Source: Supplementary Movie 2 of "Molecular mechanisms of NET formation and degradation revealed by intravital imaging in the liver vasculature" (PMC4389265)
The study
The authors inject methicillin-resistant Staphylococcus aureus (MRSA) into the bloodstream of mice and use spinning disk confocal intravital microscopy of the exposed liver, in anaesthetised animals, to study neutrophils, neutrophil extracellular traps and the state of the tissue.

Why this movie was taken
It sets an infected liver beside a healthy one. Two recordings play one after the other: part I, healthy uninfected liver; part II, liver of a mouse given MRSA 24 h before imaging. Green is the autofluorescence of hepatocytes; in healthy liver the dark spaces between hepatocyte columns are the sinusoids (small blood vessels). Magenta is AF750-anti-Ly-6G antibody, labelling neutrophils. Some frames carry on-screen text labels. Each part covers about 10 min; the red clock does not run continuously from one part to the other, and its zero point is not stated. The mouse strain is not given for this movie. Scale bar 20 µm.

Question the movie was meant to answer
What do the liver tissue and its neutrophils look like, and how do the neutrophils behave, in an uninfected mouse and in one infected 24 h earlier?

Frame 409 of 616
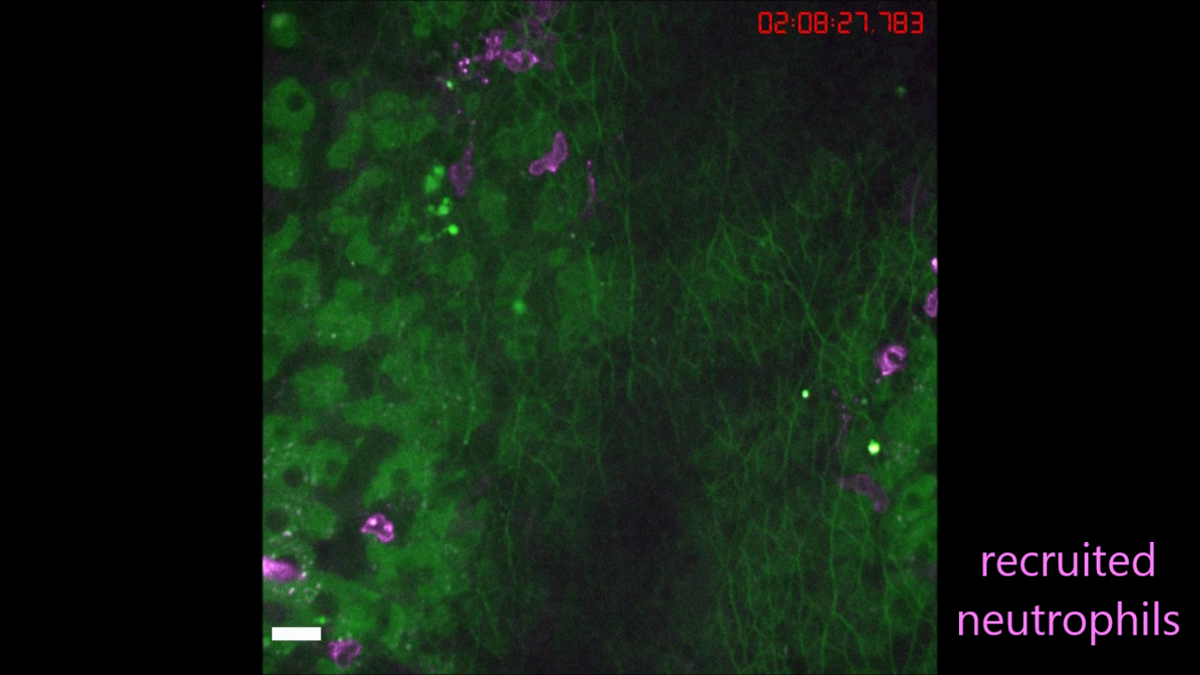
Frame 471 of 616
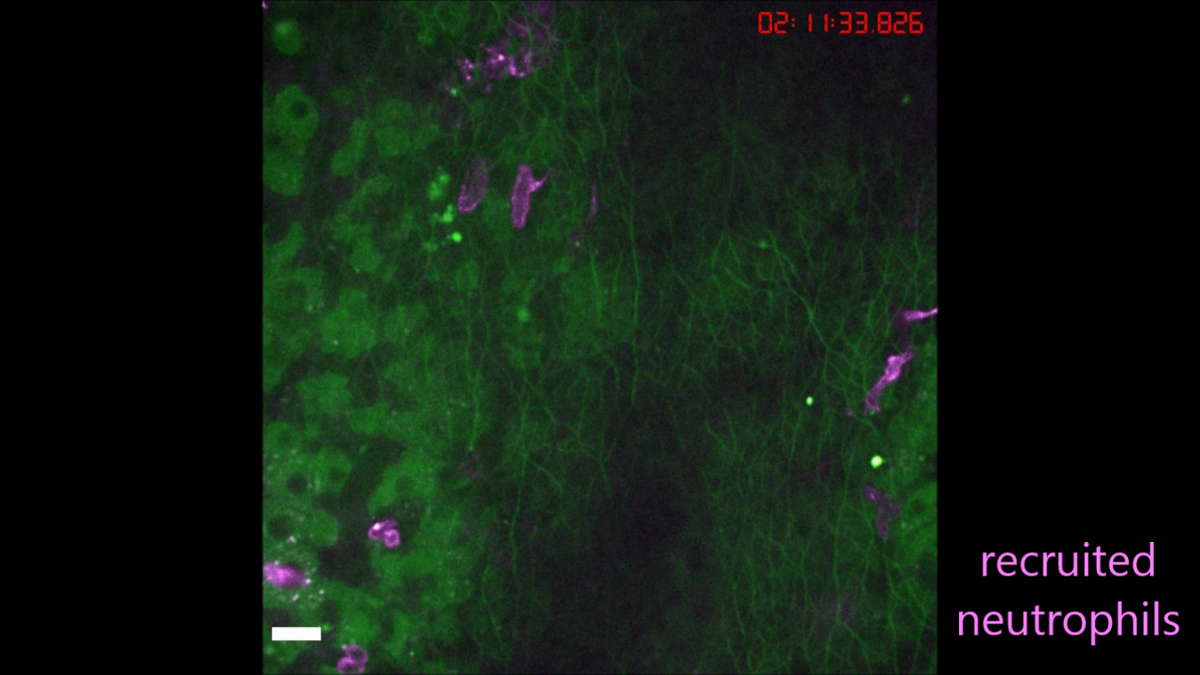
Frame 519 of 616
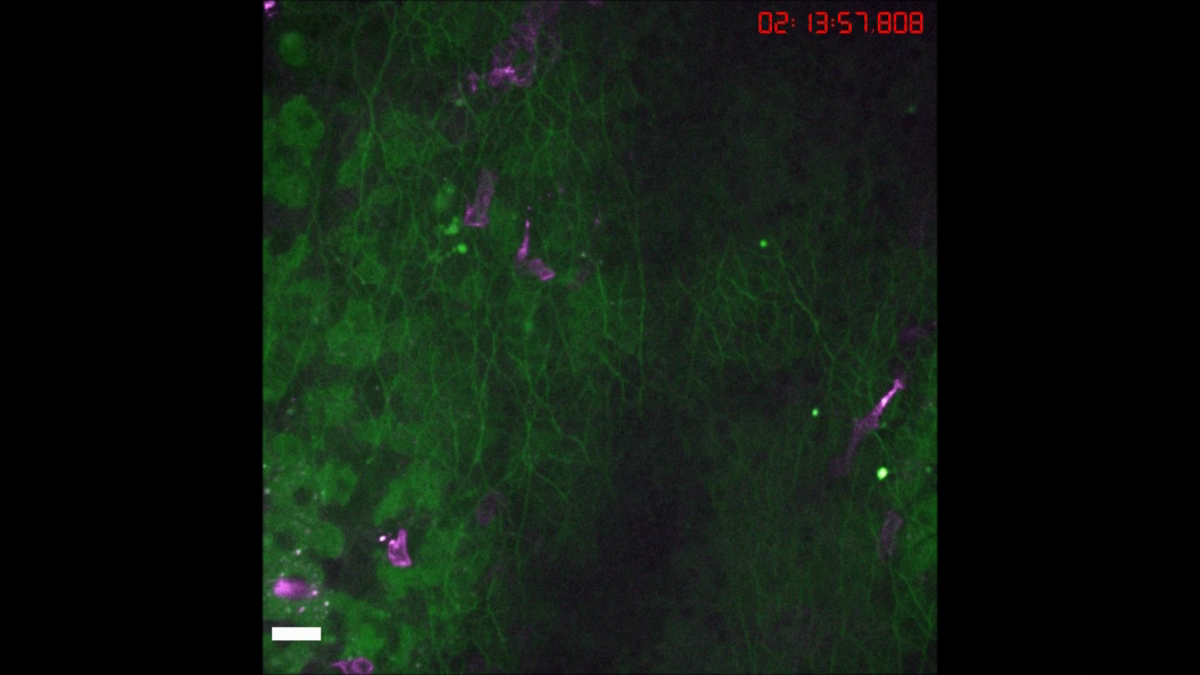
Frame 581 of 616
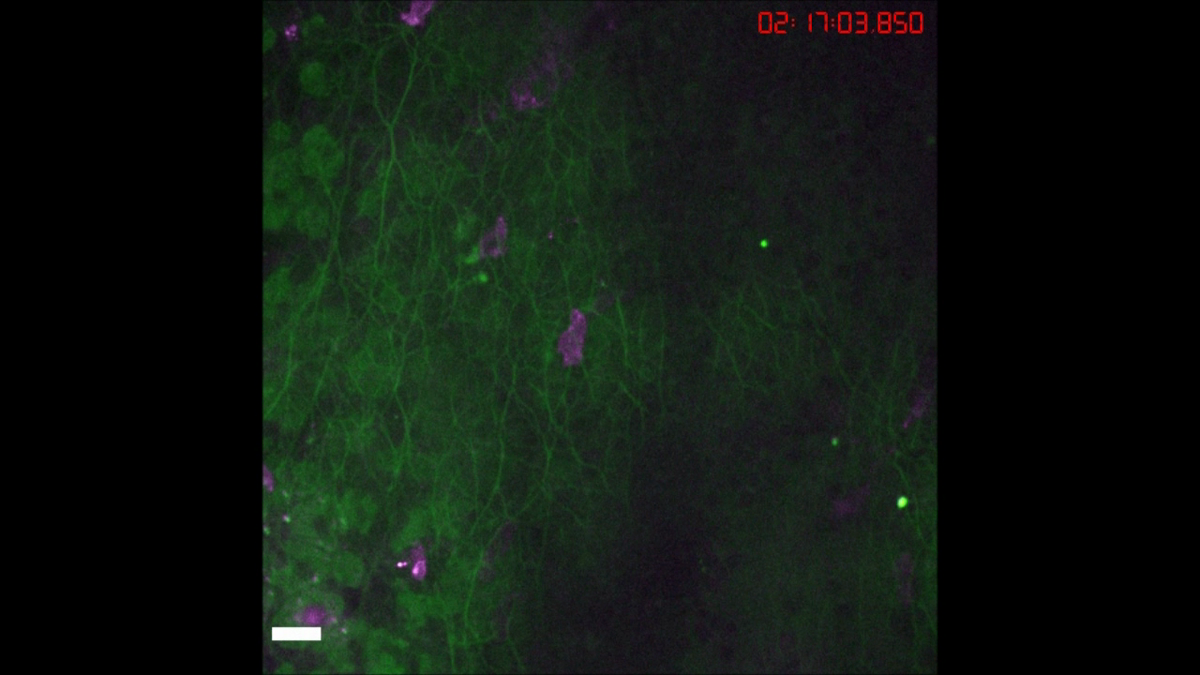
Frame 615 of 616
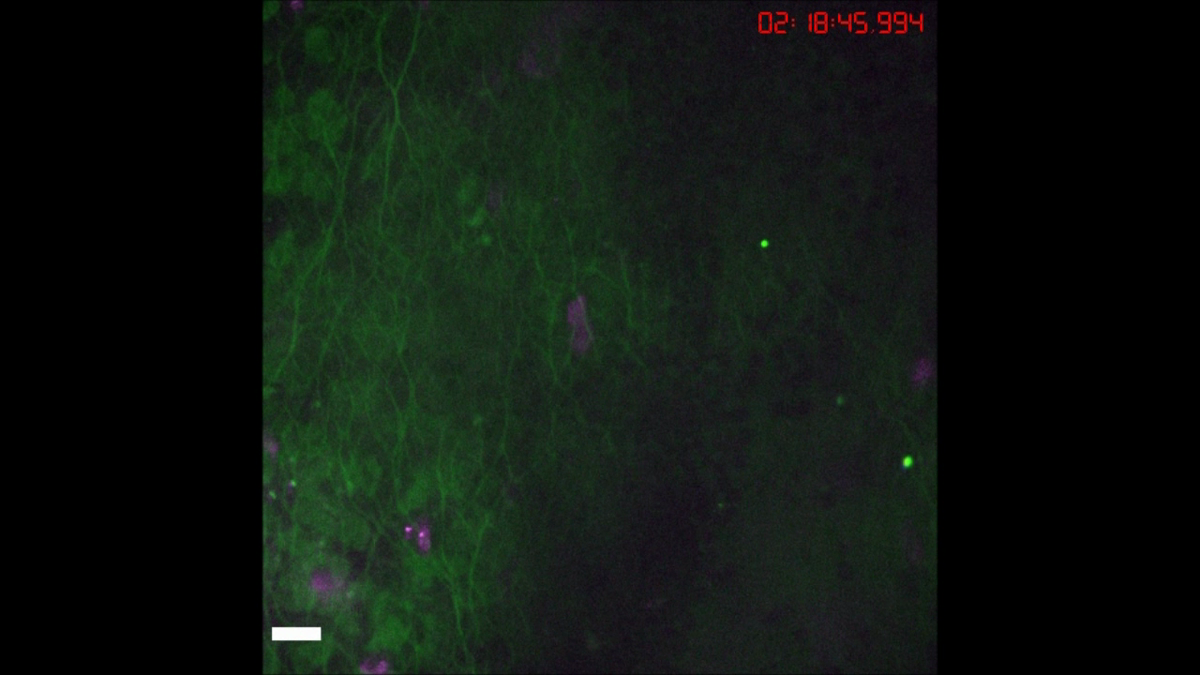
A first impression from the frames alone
A following neutrophil may meet and take up the beaded membrane strand left by the cell ahead. Seen: the stretched neutrophil's bright rear thins into a row of beads (519-544), which separates from its body. By 558-586 the row projects from a fainter Ly-6G-positive body behind it. By 600 that body is still present as a diffuse patch and the beads can no longer be distinguished. Known: migrating leukocytes can leave membrane trails that later cells read. Inference: the follower may use the strand as a track, or retrieve it. Alternatives: the beads are the leading cell's own tail remnant, the follower's own protrusion, or simply went out of focus, since focus is drifting here.

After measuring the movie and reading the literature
Neutrophil tails snap and touch following cells
In one infected mouse liver, two crawling neutrophils left beaded tail strands that lay against the next neutrophil, but a third strand with no neutrophil near it drew back just as far, so uptake by the follower is not shown.

The decisive tests come first: depth, two-colour membrane labels and a recording that continues after contact are all missing, and the one comparison that could be made speaks against uptake.

Neutrophils that crawl while their rear still sticks pull out long tails, which can break. This movie shows that clearly at the edge of damaged tissue in one infected liver. After drift correction, the strand reported by the first reader is real. Cell B stretches, its bright rear thins into beads, and the row parts from its body at about frames 541-549. A fainter neutrophil, C, overlaps the row's upper end. That is contact in projection only. The reported ending is wrong: the lowest bead is still visible at 597-599 beside C, and after 601 focus and field jump.

An earlier event on the same path looks similar, with cell A leaving beads against B. A third strand, on the left, has no other neutrophil within 14.5 um after it breaks. The lowest beads draw back 5.9 and 6.3 um with a follower and 6.2 um without one, against 0.3-2.4 um for fixed spots. Drawing back therefore needs no follower. Elastic recoil is the likely cause, inferred from three strands of which only one lacks a follower.

Some results lean the other way. The upper bead beside C also shifts 2.5 um. Bead signal falls while C brightens, but focus is changing and beads cross the measuring boxes. Three older spots lay on the track before B crawled over it; two distinct spots were there afterwards, one at about a third of its brightness. That argues against complete clearing, but B may also have added material. Single-bead brightness falls in all three strands.

Whether the follower reads the strand as a track is untested; all three cells may simply share a channel.

Only Movie 3 of the other four labels neutrophils; it shows bright-tailed cells and one apparent detached remnant without a follower. The healthy part has one nearly stationary round cell. The source paper mentions crawling neutrophils near lesions, and the figures and supplement viewed show no strands.

Detaching uropods, trails and neutrophil fragments are established (PMC7806483; PMC13694715). What is left as new is small: two strand-to-follower contacts in one liver, neither with a recorded uptake. Two-colour neutrophils with z stacks would decide it.

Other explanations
1. Follower takes up or pulls in the strand: about 10%. For: 2 of 2 contact events shorten towards the follower; bead-box signal falls 6354 to 1644 over 545-597 while the follower box rises 12345 to 21245; top bead shifts 2.5 um; one deposit dims. Against: 1 of 1 strand without a follower recoils equally; beads move between the two boxes; focus changes (B body 18084 to 8666); beads still resolved at the last usable frames.
2. Follower uses the strand as a guidance track: 10-15%, may coexist. For: A, B and C use one path. Against: a shared channel explains that; no cell is seen to turn towards a strand. No test for this was possible.
3. The beads are the follower's own protrusion: about 5%. For B to C, the strand is continuous with B before parting. For A to B this is less certain, as B is close when the break is seen.
4. Focus or drift artefact: about 3% for the strand and its break (registration, frame 579, fixed spots), but focus does explain the reported disappearance by 600.
5. Antibody capping of Ly-6G at the rear makes the tail look brighter: possible, untested.

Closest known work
Nearest opened: PMC13694715, mouse intravital imaging of tethered, elongated neutrophil rears and small neutrophil fragments in inflamed venules, with more fragments without GPR84. Same: tail, tether, fragments in vivo. Differs: not liver; no follower contact in the passages read.
PMC7806483 (opened): neutrophil-derived trails from elongated uropods that detach, including with S. aureus stimulation in vitro; attract monocytes and are taken up by macrophage-like cells. It cites trails guiding CD8 T cells in influenza (original not found). Differs: chamber experiments, recipient not a neutrophil.
PMC10431918 (opened): uropod trapped at the vessel wall, CD31 helps it detach. Differs: no beads or followers in passages read.
PMC12365025 (not opened, abstract): migrasome review; retraction fibres rupture, vesicles absorbed by neighbours.
PMC9358840 (not opened, abstract): neutrophil trogocytosis.
Left as new: only the view of strands breaking with a second neutrophil in contact, 2 events in one infected liver. The searches, up to ten and limited to openly licensed papers, found no report of a neutrophil retrieving another's trail in liver.

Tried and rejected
Box intensity accounting as proof of transfer: rejected, beads cross the box edge and focus changes. Per-bead brightness: all three dim, not decisive. Endpoint displacement from single frames gave 7.2, 5.5 and 6.9 um; replaced by three-frame means 5.9, 6.3 and 6.2 um. My first claim that the upper anchor is fixed: withdrawn, it shifts 2.5 um. My first claim that the three older deposits all remain: narrowed to 2 distinct spots. First crop misplaced because the image is inset. Green spot at (763,243) as tissue marker: rejected, fixed in the camera frame.

